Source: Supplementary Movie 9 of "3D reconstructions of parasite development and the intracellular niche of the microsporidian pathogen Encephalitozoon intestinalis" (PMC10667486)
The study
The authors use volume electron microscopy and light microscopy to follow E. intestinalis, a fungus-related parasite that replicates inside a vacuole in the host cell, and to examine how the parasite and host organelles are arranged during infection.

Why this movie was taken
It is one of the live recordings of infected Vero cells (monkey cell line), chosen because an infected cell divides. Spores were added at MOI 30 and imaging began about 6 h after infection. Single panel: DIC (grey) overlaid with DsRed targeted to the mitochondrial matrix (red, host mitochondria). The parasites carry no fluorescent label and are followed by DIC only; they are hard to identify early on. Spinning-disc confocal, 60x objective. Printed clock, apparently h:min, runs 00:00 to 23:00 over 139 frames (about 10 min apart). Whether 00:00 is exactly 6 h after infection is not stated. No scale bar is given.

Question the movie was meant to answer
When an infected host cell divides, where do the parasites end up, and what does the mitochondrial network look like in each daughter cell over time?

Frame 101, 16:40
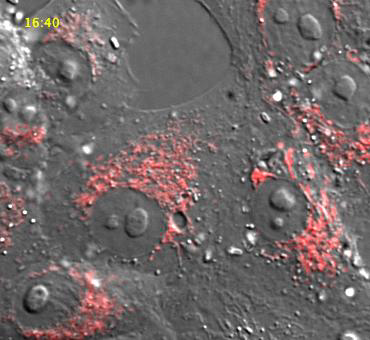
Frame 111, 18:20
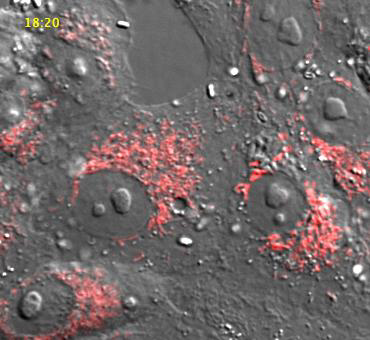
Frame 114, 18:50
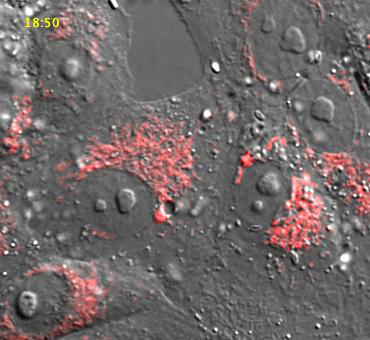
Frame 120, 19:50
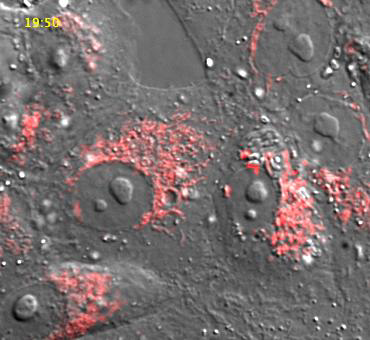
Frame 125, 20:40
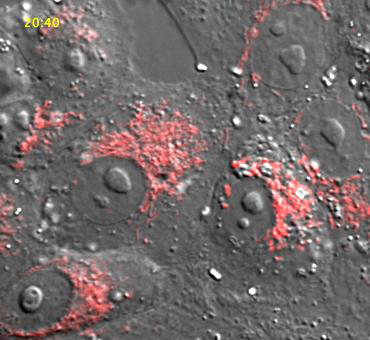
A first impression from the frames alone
Thick, bright, compact mitochondria form next to the parasites while the sister keeps fine filaments. Frames: a cord near the hollow turns into a very bright clump by 16:20. Thick, saturated clumps and cords then recur at the parasite-nucleus interface through 23:00, while the first daughter's cap stays finely filamentous. The coarse form appears first beside the parasites, so the effect may be local rather than cell-wide. Inference: vacuole tethering, local fission and swelling, or matrix condensation could cause it. Stacking in a crowded zone would also raise brightness. The sister is an unusually good internal control, since age, DsRed content and genotype are shared.

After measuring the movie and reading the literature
Host mitochondria bunch up beside growing parasites
In one pair of daughter cells, the one holding a visible parasite cluster has brighter, more clumped mitochondria than her sister, and one clump forms right beside the parasites, but the pixels of this movie do not show that brightening is tied to the parasites' position, and the source paper already describes this kind of change.

The test that matters most came out against the finding. If parasites brighten the mitochondria next to them, the area around the vacuole should stand out from other places in the same cell. It does not: in frames 97-101, when the clump is clearest, 20% of arbitrary placements in the infected cell and 16% in the sister give an equal or larger near-minus-far difference, and no time block passes the same-cell 95th percentile. Tests for swelling or condensation need z-stacks or a potential dye and cannot be run here.

What is seen, in 1 daughter pair: a bright clump forms between the parasite cluster and the nucleus (frames 96-103). The 95th percentile of signal is then 136 near, 118 far and 95 in the sister. Near exceeds far in 32 of 36 frames up to frame 122 and in 5 of 17 after; near exceeds the sister in 53 of 53. Excluding bright and dark DIC pixels leaves the order unchanged. Frames are correlated, so these counts are not replicates.

'Thick' is not supported as a lasting state: ridge scale rises near the vacuole around frames 95-103 only, though the measure was insensitive on Movie 8. The fraction of very bright pixels is not higher near the vacuole in frames 93-96 or after 106. By eye the clump bunches up and is drawn into a cord along the nucleus, which suits overlap better than swelling.

The sister is an imperfect control. The infected daughter was about 10% brighter by frames 78-86, and her mitochondrial area shrinks later. The sister's round hollow is unidentified, and parasites are unlabelled.

Movie 8 (1 cell) gives partial support: object length at the parasite-filled pole drops from 82 to 26 px between frames 60-68 and 78-86 while the upper part stays near 130 px. Pole objects were also short at the start, and later spread was not seen in this measure.

The source paper already reports local change near the vacuole spreading through the network, and, citing this movie, a fragmented network in the infected daughter versus a filamentous one in the uninfected sister, in five divisions. Its figures show compact mitochondria around infection clusters and packed between vacuole and nucleus. Related species bind host mitochondria and fragment them through DRP1.

Verdict: the clump and the contrast between daughters are real in this pair; locality, thickening and cause are not established here. What is left as new is one transient clump-to-cord event. The raw data the authors deposited might settle it.

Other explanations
(A) Overlap or bunching of ordinary-width mitochondria in the vacuole-nucleus gap. For: clump draws out into a cord in 1 of 1 event; no lasting width gain. Against: does not explain the late far brightening. About 0.6 as the main cause of the frame 97-101 clump; compatible with the best explanation.
(B) Ordinary patchiness of the network, the vacuole happening to lie by a bright patch. For: 20% of same-cell placements equal or beat the real difference in frames 97-101. Against: sustained sign, 32 of 36 frames, though frames are correlated. About 0.35 for the near-far difference.
(C) Smaller or thicker infected cell. For: mitochondrial area falls from 3867 px (frame 110) to 2428 px (138), and brightness ratio 1.10 by frame 78. Against: cell thickness not measured. About 0.35 as a contributor to the sister contrast.
(D) Swelling or matrix condensation. For: EM shows rounder mitochondria in infected cells. Against: the first clump reshapes into a cord. About 0.2; needs z-stacks and a potential dye, not available.
(E) Display artefact. Tested with mid-grey pixels only; order unchanged. Under 0.1.
(F) DRP1 fission: known in related species, not resolvable here.

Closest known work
PMC10667486 (source, opened) is nearest: same movie, local-first and sister-contrast claims; it says shorter, less tubular, not thick and bright. PMC9321008 (opened passages): E. hellem and E. cuniculi, DRP1-dependent host mitochondrial fragmentation, fixed cells scored per cell, no daughter or distance comparison. PMC4233961 (opened passages): E. cuniculi vacuole coated by a single layer of bound mitochondria in EM, no live shape change. PMC6703431 (abstract only): E. hellem SSP1 binds host VDAC. Left as new: only the single transient clump-to-cord event.

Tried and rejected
Vacuole-specific brightening: failed the moved-zone test. Lasting thickening: not found, but the width measures were insensitive on Movie 8. Granulometry tracks mass extent, not filament width; not used for width. Mean intensity by zone: weak. Sister's hollow as a control: near-minus-far swings from -18 to +23 over 8 frames, uninformative. Repeated or spliced frames: none (frame differences 14.7-26.9). Bleaching: red rises over the movie. First attempt at the moved-zone test returned nothing and was rerun. Neighbouring cells: width measured, brightness not; their infection status is unknown. Literature search for local spread found nothing closer.

